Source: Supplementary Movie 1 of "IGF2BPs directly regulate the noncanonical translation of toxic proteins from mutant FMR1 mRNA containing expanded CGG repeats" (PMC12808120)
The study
The authors ask whether IGF2BP RNA-binding proteins affect production of the polyglycine protein FMRpolyG from FMR1 RNA with expanded CGG repeats. Besides human cells, they use C. elegans carrying the human FMR1 5'UTR with 99 CGG repeats fused to GFP (99xCGG), with or without a disruption of imph-1, the worm IGF2BP gene.

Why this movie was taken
It is one of four motion movies, one per genotype (wild type, 99xCGG, imph-1Δ, 99xCGG; imph-1Δ). This one is the wild type. It appears to illustrate the thrashing assay: a single 3-day-old adult, kept at 25 °C, is placed in 1 ml of M9 buffer on an empty 55 mm plate, left for 1 min, then watched under a dissecting microscope while body bends are counted by hand for 1 min. The view is a single transmitted-light panel without fluorescent markers. There is no printed clock or scale bar; frame interval and magnification are not stated, and many frames are repeats.

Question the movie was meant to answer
How does a wild-type adult worm move, as a reference for the other genotypes?

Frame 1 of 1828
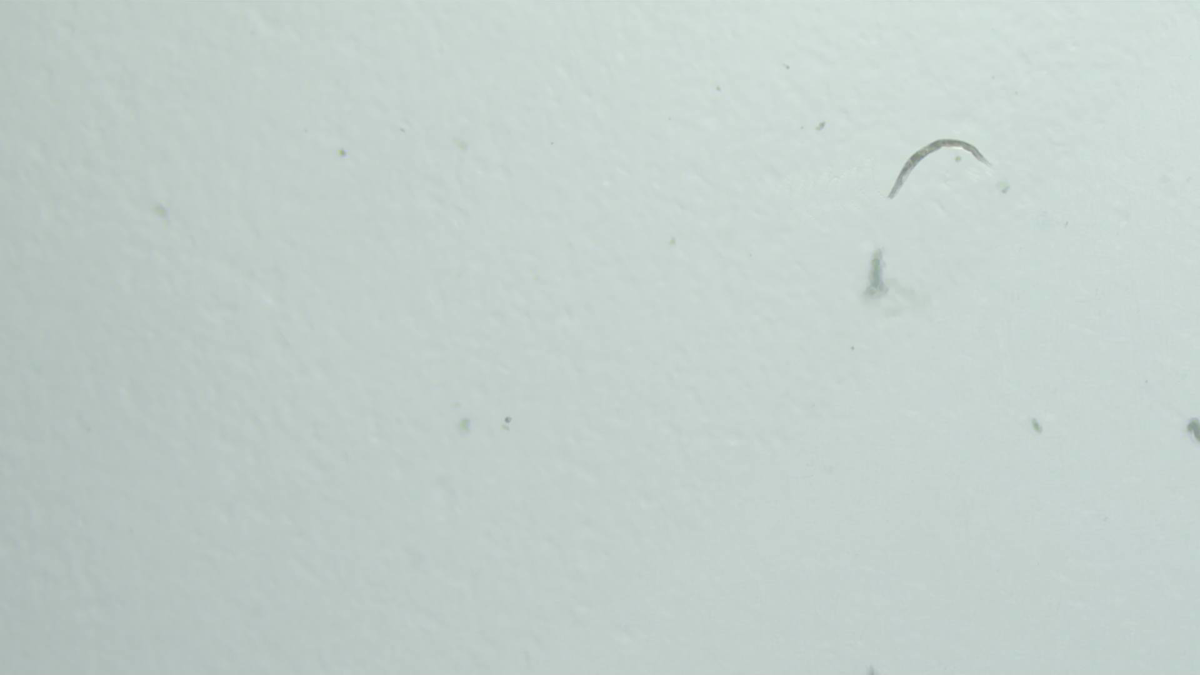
The wild-type worm is bent along its whole length into a single smooth arc, so the body-wall muscle on the inner side is probably shortened while the opposite side is stretched. An arc of this kind fits the C-shaped posture of swimming; worms crawling on agar usually hold a tighter S-shaped wave. One frame cannot show whether the bend is being made, released or held.

From other work, four longitudinal strips of muscle, two dorsal and two ventral, bend the body against its pressurised interior and elastic cuticle. Cholinergic motor neurons excite muscle on one side while GABAergic neurons relax the other, and stretch feedback helps pass each bend from head to tail. In thrashing assays one thrash is usually a single side-to-side movement, so a full cycle gives two [PMC2729753].

Thrashing therefore tests neurons, synapses, muscle and energy supply together, without saying which one fails. This animal carries no 99xCGG transgene and has intact imph-1, so it sets the baseline for asking whether the repeats impair movement and whether losing imph-1 changes that. The body looks dark against transmitted light, probably because of gut granules and, in an adult, eggs; one end thins to a pale point, perhaps the tail, but head and tail are not yet certain.

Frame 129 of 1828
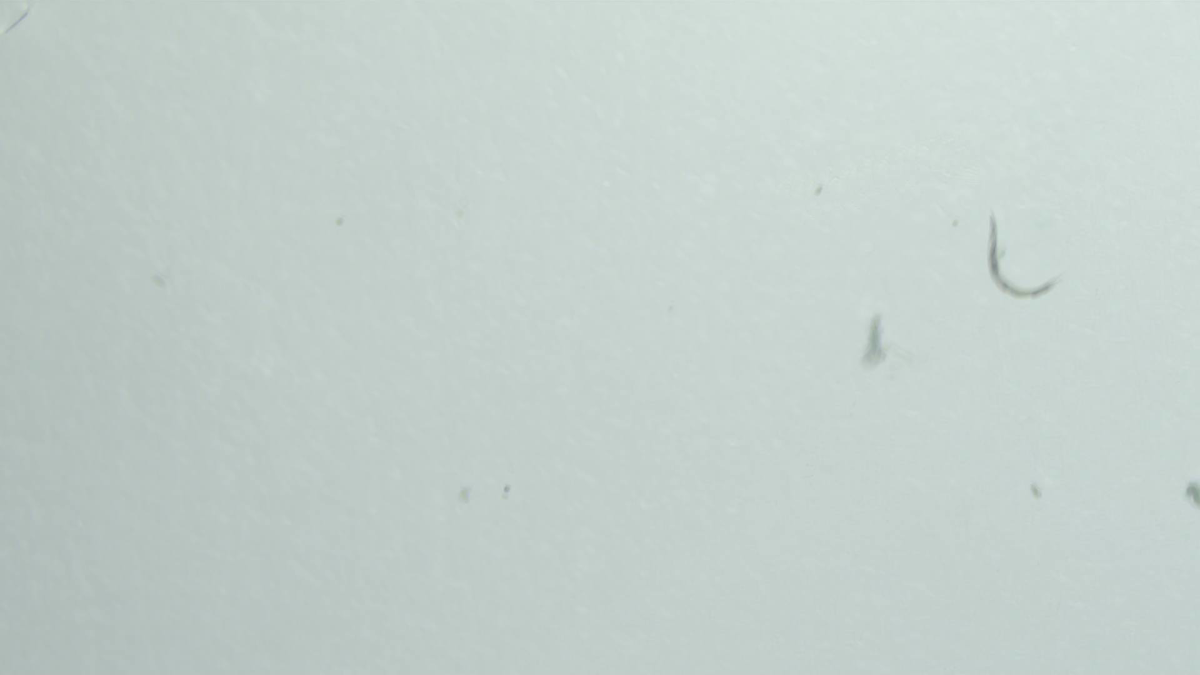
The worm swims forward through about six complete bend cycles, so its body-wall muscle is already alternating in a steady rhythm. Each cycle lasts roughly 20 movie frames. A new bend starts at the pale leading end while the rest still holds the old curve, so the body passes through an S before most of it joins the opposite arc.

The bend therefore travels along the body, presumably as muscle on the shortened side is relaxed while the other side is excited and stretch feedback recruits the next segments. The worm advances about two-thirds of a body length toward the end where bends begin. Forward waves start at the head, so that pale end is more likely the head, where the pharynx lacks gut granules, than the tail I suggested; a reversal would argue the opposite.

The path curves steadily to the worm's right-hand side of travel, and its heading swings by about 60°. Whole-body arcs on the two sides are about equally deep, but averaged over strokes the head third curves slightly to the right. The head is therefore probably steering, although whether that side is dorsal or ventral cannot be seen.

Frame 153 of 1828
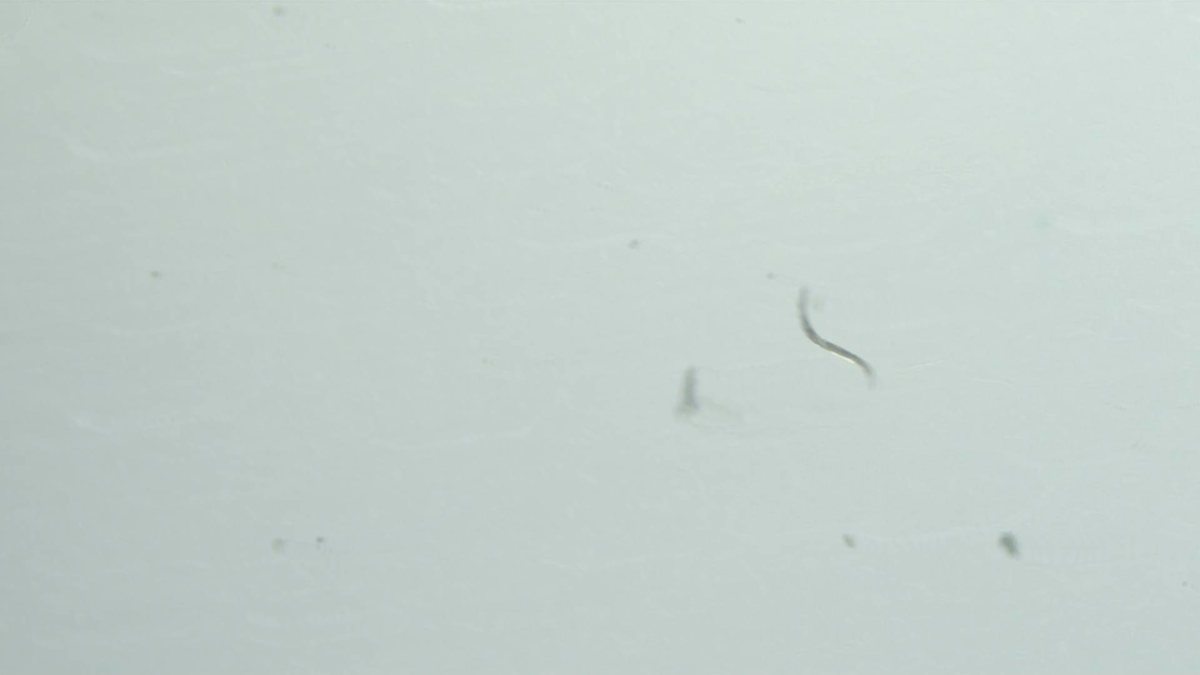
The worm completes a full swim cycle and starts another, so its body-wall muscle alternates promptly between sides. The body leaves its starting arc, passes through an S and adopts the opposite, somewhat shallower arc. It returns through the reversed S to the original bend about 20 movie frames later, then begins the next switch. The leading end turns first each time while the trailing half still holds the old curve, as expected when each segment relays the bend to the next.

Repeating this sequence argues for a self-sustaining rhythm rather than a single escape twitch. In other work, motor circuits and stretch feedback sustain such rhythms; this movie cannot separate their roles. Allowing for the shifting field, the worm advances only a fraction of its length toward the end that starts each bend. This supports calling that end the head. The body also broadens quickly behind this pale, blunter tip, whereas the trailing end narrows over a longer stretch, as a tail does, so sustained backward swimming is unlikely.

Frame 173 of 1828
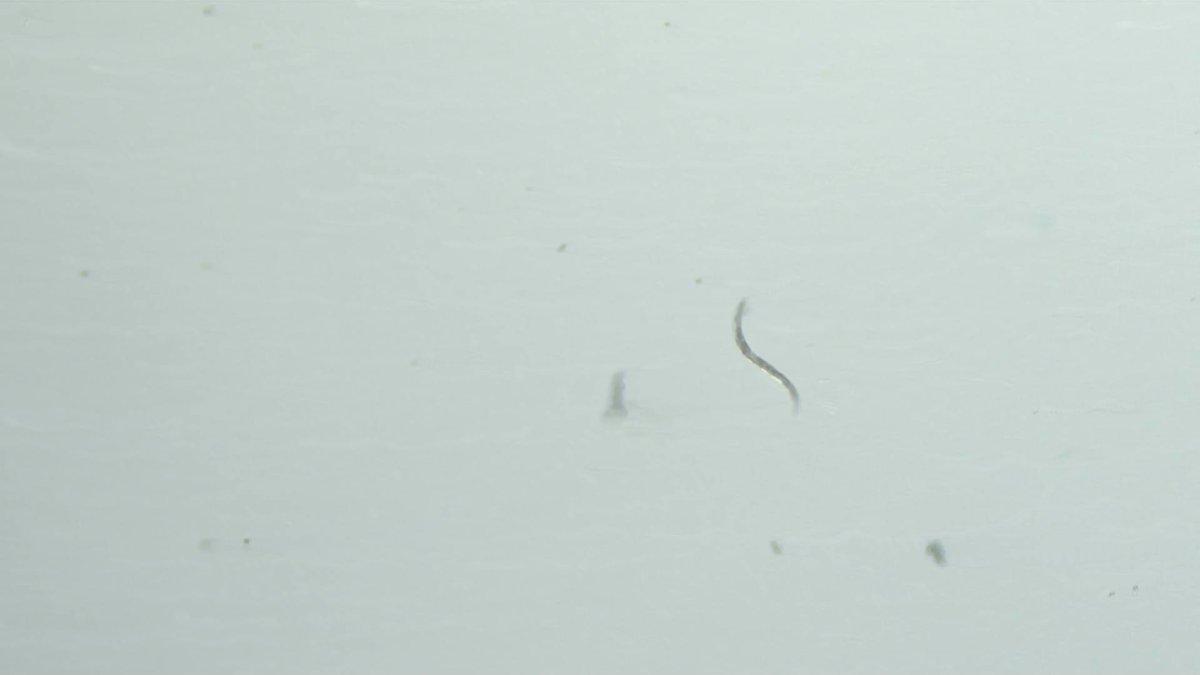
The worm completes another full swim cycle and returns to nearly the same S, so its motor circuit is holding a regular rhythm. The leading end flexes first, the body joins one arc, and that end then reverses and draws the body into the opposite arc before the next switch begins. The cycle again spans about 20 movie frames, and the two arcs come roughly 10 frames apart, so dorsal and ventral muscle probably share the time about equally. One arc again looks deeper, perhaps from unequal bending strength or simply from which phases were captured.

The animal gains only about a tenth of its body length per cycle relative to the debris, toward the leading end. At this small scale viscous drag outweighs coasting, so a travelling wave, which is not the same run backward, can produce thrust, but the body mostly slips. Thrashing counts therefore measure neuromuscular rhythm, not distance covered.

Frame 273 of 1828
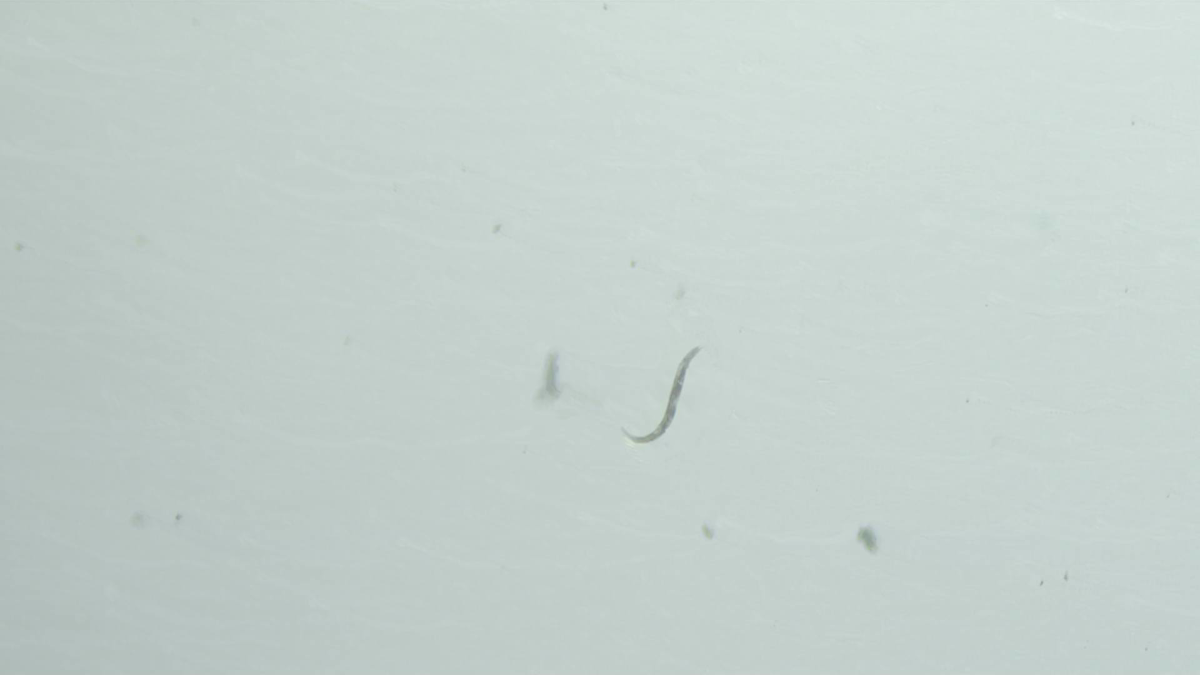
The worm keeps swimming while its path turns, so the motor circuit is probably adding a steering bias to the stroke rhythm. Over five cycles of about 20 movie frames each, its head-to-tail axis swings by roughly 60° to the right, as it did earlier. The turn accumulates evenly, about 12° per cycle. Over the same interval it gains about half a body length toward the leading end, again a tenth per cycle.

Both full arcs and both S shapes recur. Each bend appears in the head third first and reaches the rear third about a third of a cycle later, which fits forward swimming with a wave about twice as long as the body.

In other work, proprioceptive SMDD head motor neurons help set whether forward movement runs straight or circles [PMC6010301]. Here the whole-body arcs on the two sides are about equally deep, so unequal strokes do not explain this turn. Averaged over strokes, the head third curves slightly toward the inside of the turn. Head steering is therefore a better guess, although local flow or body rolling could contribute.

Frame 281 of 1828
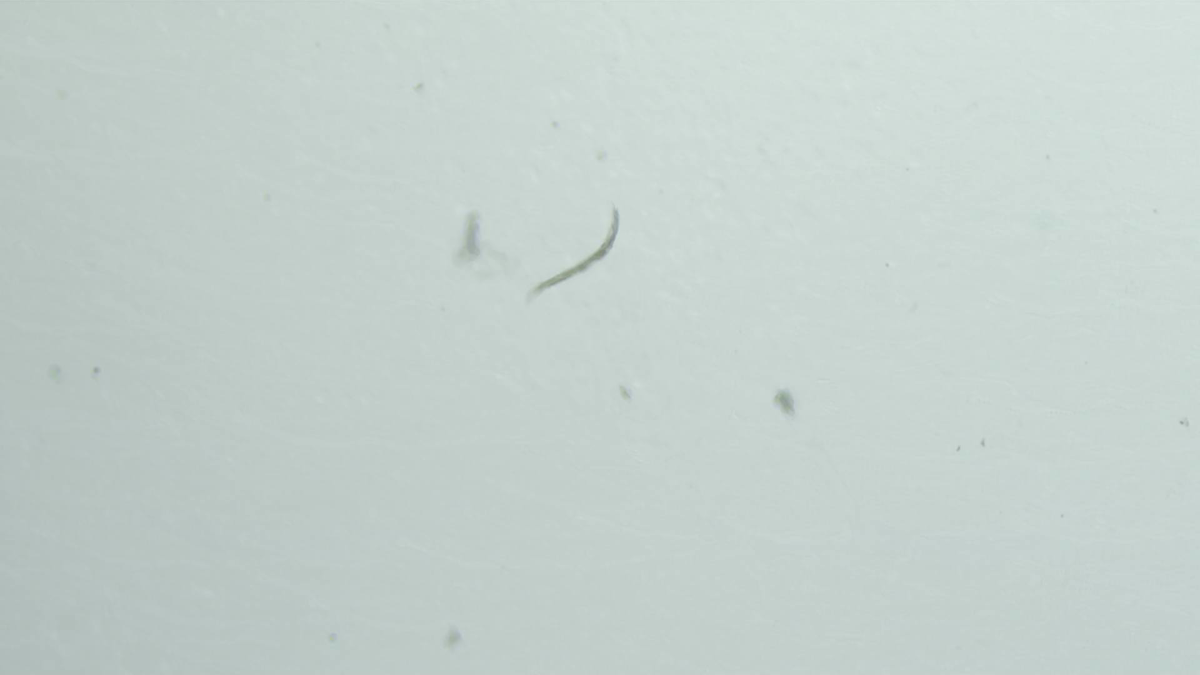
The worm passes one bend along its body and begins the opposite one, and this closer sequence shows the order of muscle recruitment directly. The deep bend at the leading end first spreads until the whole body forms a single C, so the trailing end, which had still curved the other way, is recruited last. The leading half then straightens while the trailing half stays curved, and the leading tip starts to turn to the opposite side.

The front muscle is thus probably released, and its opposing muscle engaged, before the rear has finished its stroke. It also fits the period of about 20 movie frames, since the worm is nearing the mirror-image S after eight.

Once the field shift is allowed for, the body barely advances; most of the movement is the leading end swinging outward, as expected within part of one stroke in a drag-dominated fluid.

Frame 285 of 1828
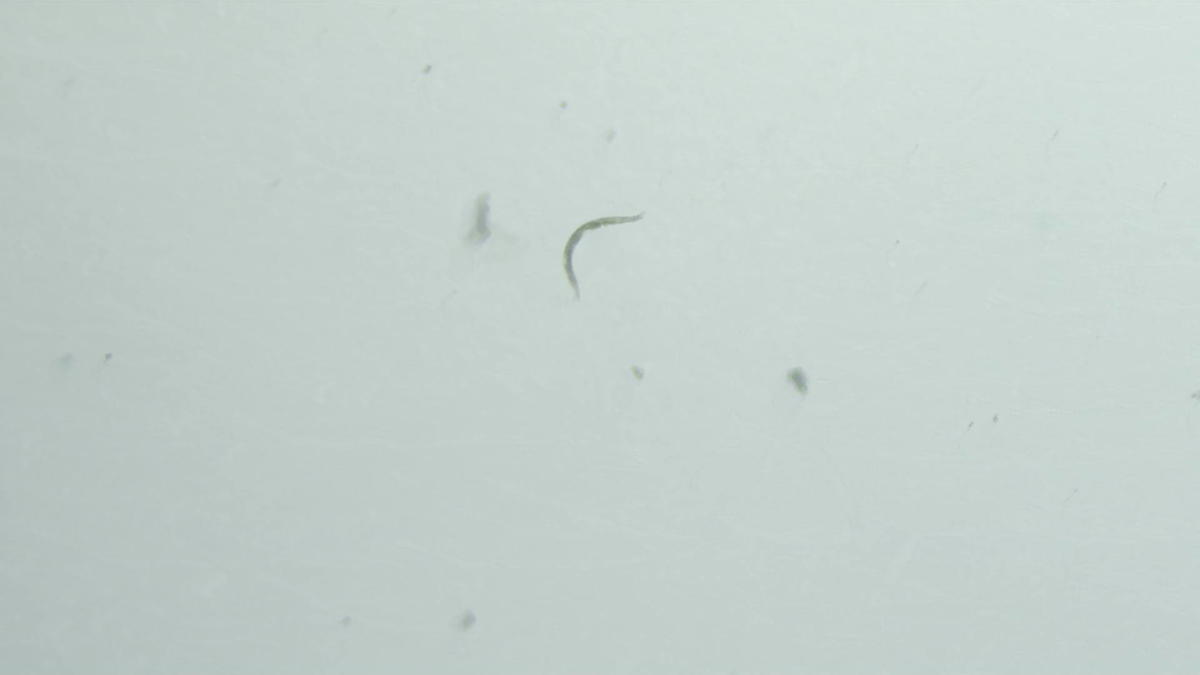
The worm completes the switch to the opposite bend, so the muscle on the side that was stretched along most of the body is now probably the shortened one. The curve that remained in the trailing half is gone except for a slight upturn at the tail-ward tip. The new arc, a mere hint at the leading tip before, is deepest through the leading half and middle. That fits activation spreading backward, with the rear segments still last to change. A rigid body rolling over could also flip an arc's apparent direction, but it would not leave the rear lagging.

The change takes four movie frames, about a fifth of the 20-frame cycle, so most of the body reverses quickly without a visible pause.

Relative to the debris, both ends swing toward the inside of the new arc while the midbody moves the other way, leaving the body's centre almost in place. This is probably the recoil expected of a free swimmer: the sideways pushes on the fluid nearly cancel.

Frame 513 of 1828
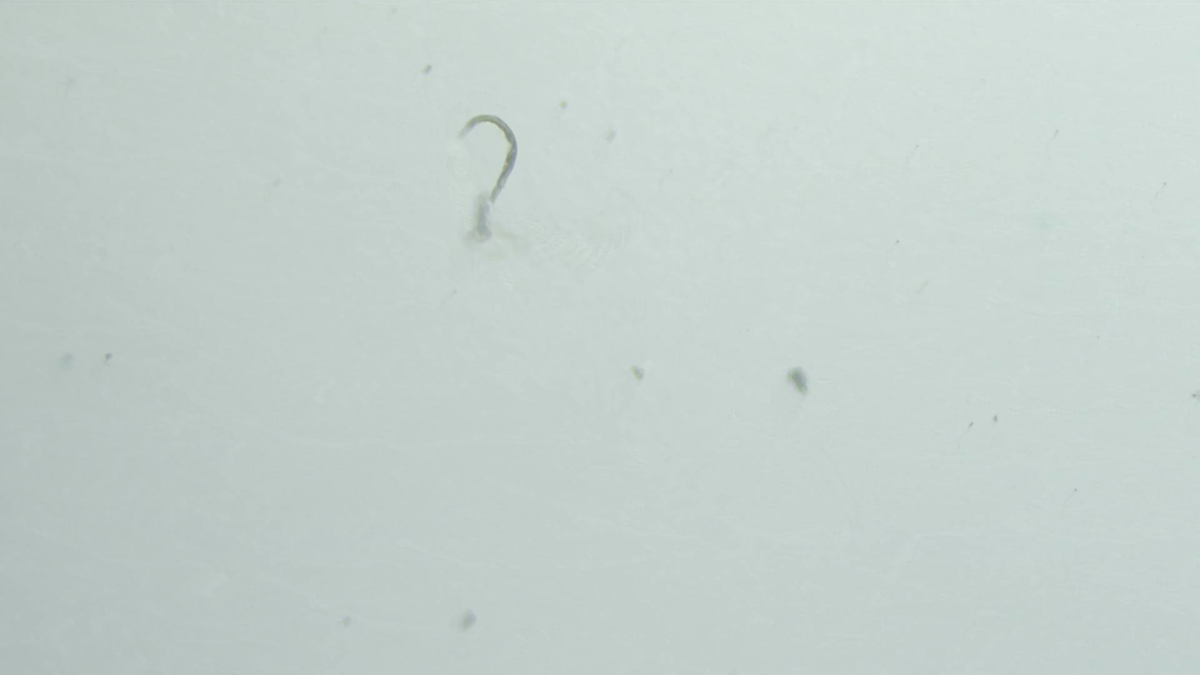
The worm keeps swimming forward and turns through a wide curve, so the motor circuit holds its rhythm while the heading changes. It completes about 12 cycles, most lasting 17 to 20 movie frames, and gains slightly more than one body length relative to the debris, again roughly a tenth per cycle. Its heading swings by about 110° to the right, continuing the turn it has held since the start.

The turn is steady rather than sharp. It builds to about 17° per cycle before the head end reaches the blurred particle, then slows to about 6–11° while the two overlap. Contact is therefore possible but did not trigger the turn, and different focus suggests they lie at different depths. No pause is seen.

Both full opposing arcs appear in every cycle and are about equally deep, so unequal strokes still do not explain the rightward turn. In the last strokes before this moment the turn fades to nothing, while the arc to the left deepens. The steering bias is probably changing sides.

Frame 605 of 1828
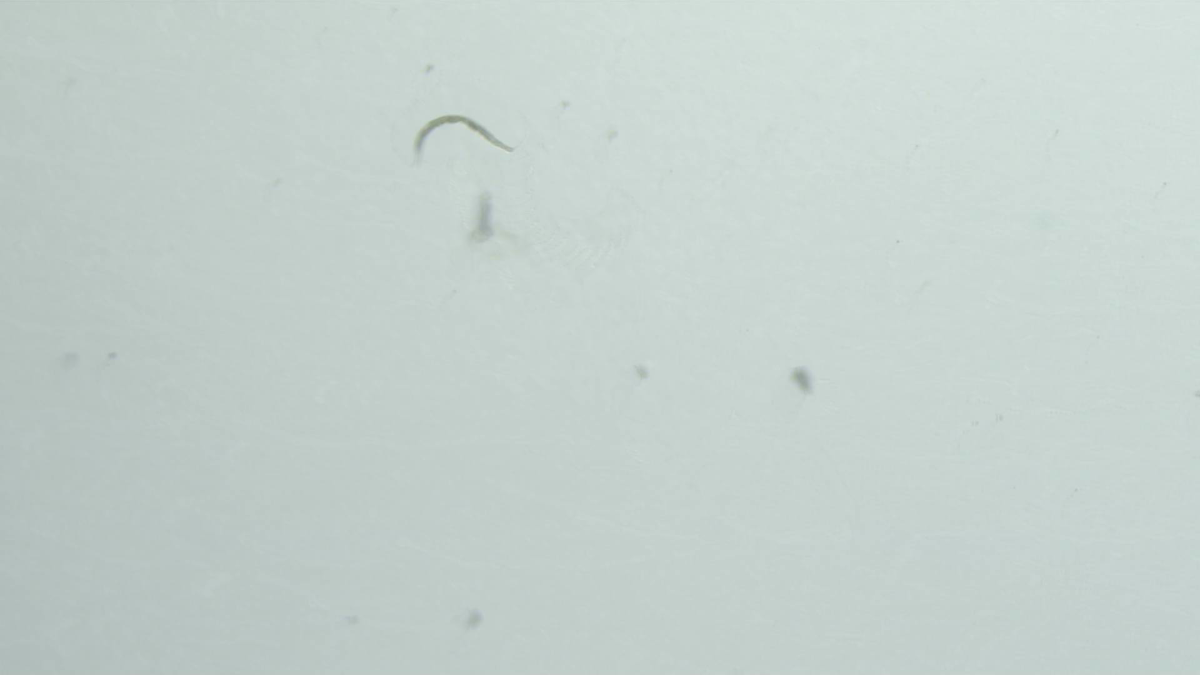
The worm reverses its direction of turning and swings its heading by about 65° to the left without stopping its stroke, so the motor circuit is probably now biasing bend depth toward that side. About half of the change comes in one stroke, which curls the body almost into a ring and resembles the deep omega bends of other reorienting worms. The bends toward the other side stay at about half to two-thirds of that side's depth, and the body reopens promptly.

The interval holds four strokes. They last about 21 to 25 movie frames, longer than the 19 just before, and the ring stroke is the longest. The rhythm therefore slows while the bends are deep. One reading is that each switch waits until the bend reaches a stretch threshold, as in a model of crawling and swimming worms [PMC8560089], but that is a guess.

This supports unequal bending as the mechanism of this turn, unlike the earlier rightward one. Stronger excitation or weaker inhibition of muscle on one side could produce it. The body advances only about a third of its length, partly because its path curves. The leading end blurs in the last posture, probably tilting out of focus, so some apparent depth differences could reflect body tilt.

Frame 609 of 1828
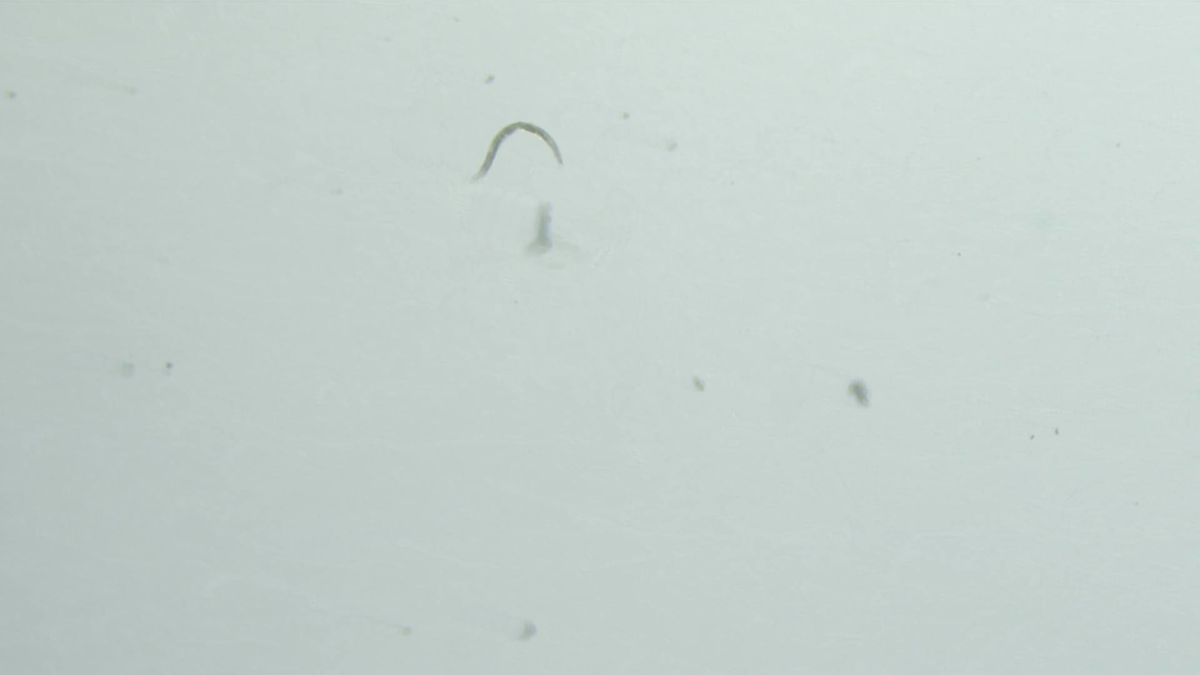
The worm passes its current bend from the leading half into the middle and trailing half, so the stroke continues at once after the sharp turn. The leading end, which had been hooked inward, straightens and its pale tip flicks slightly outward, while the trailing end, which had been almost straight, curves into the same arc. The bend keeps about the same depth as it moves, so the rear segments are being recruited rather than the whole body relaxing.

Probably, front muscle on the inner side is being released and its opponent engaged while shortening spreads tailward on the inner side. This head-to-tail order again supports forward swimming and my choice of head end.

The body's centre hardly moves relative to the debris, as expected over a fraction of a stroke. The leading end regains focus, which fits either tilt, as I suggested, or blur from a fast swing. The new posture appears by frame 607; its apparent hold afterward probably reflects a repeated frame, not a pause.

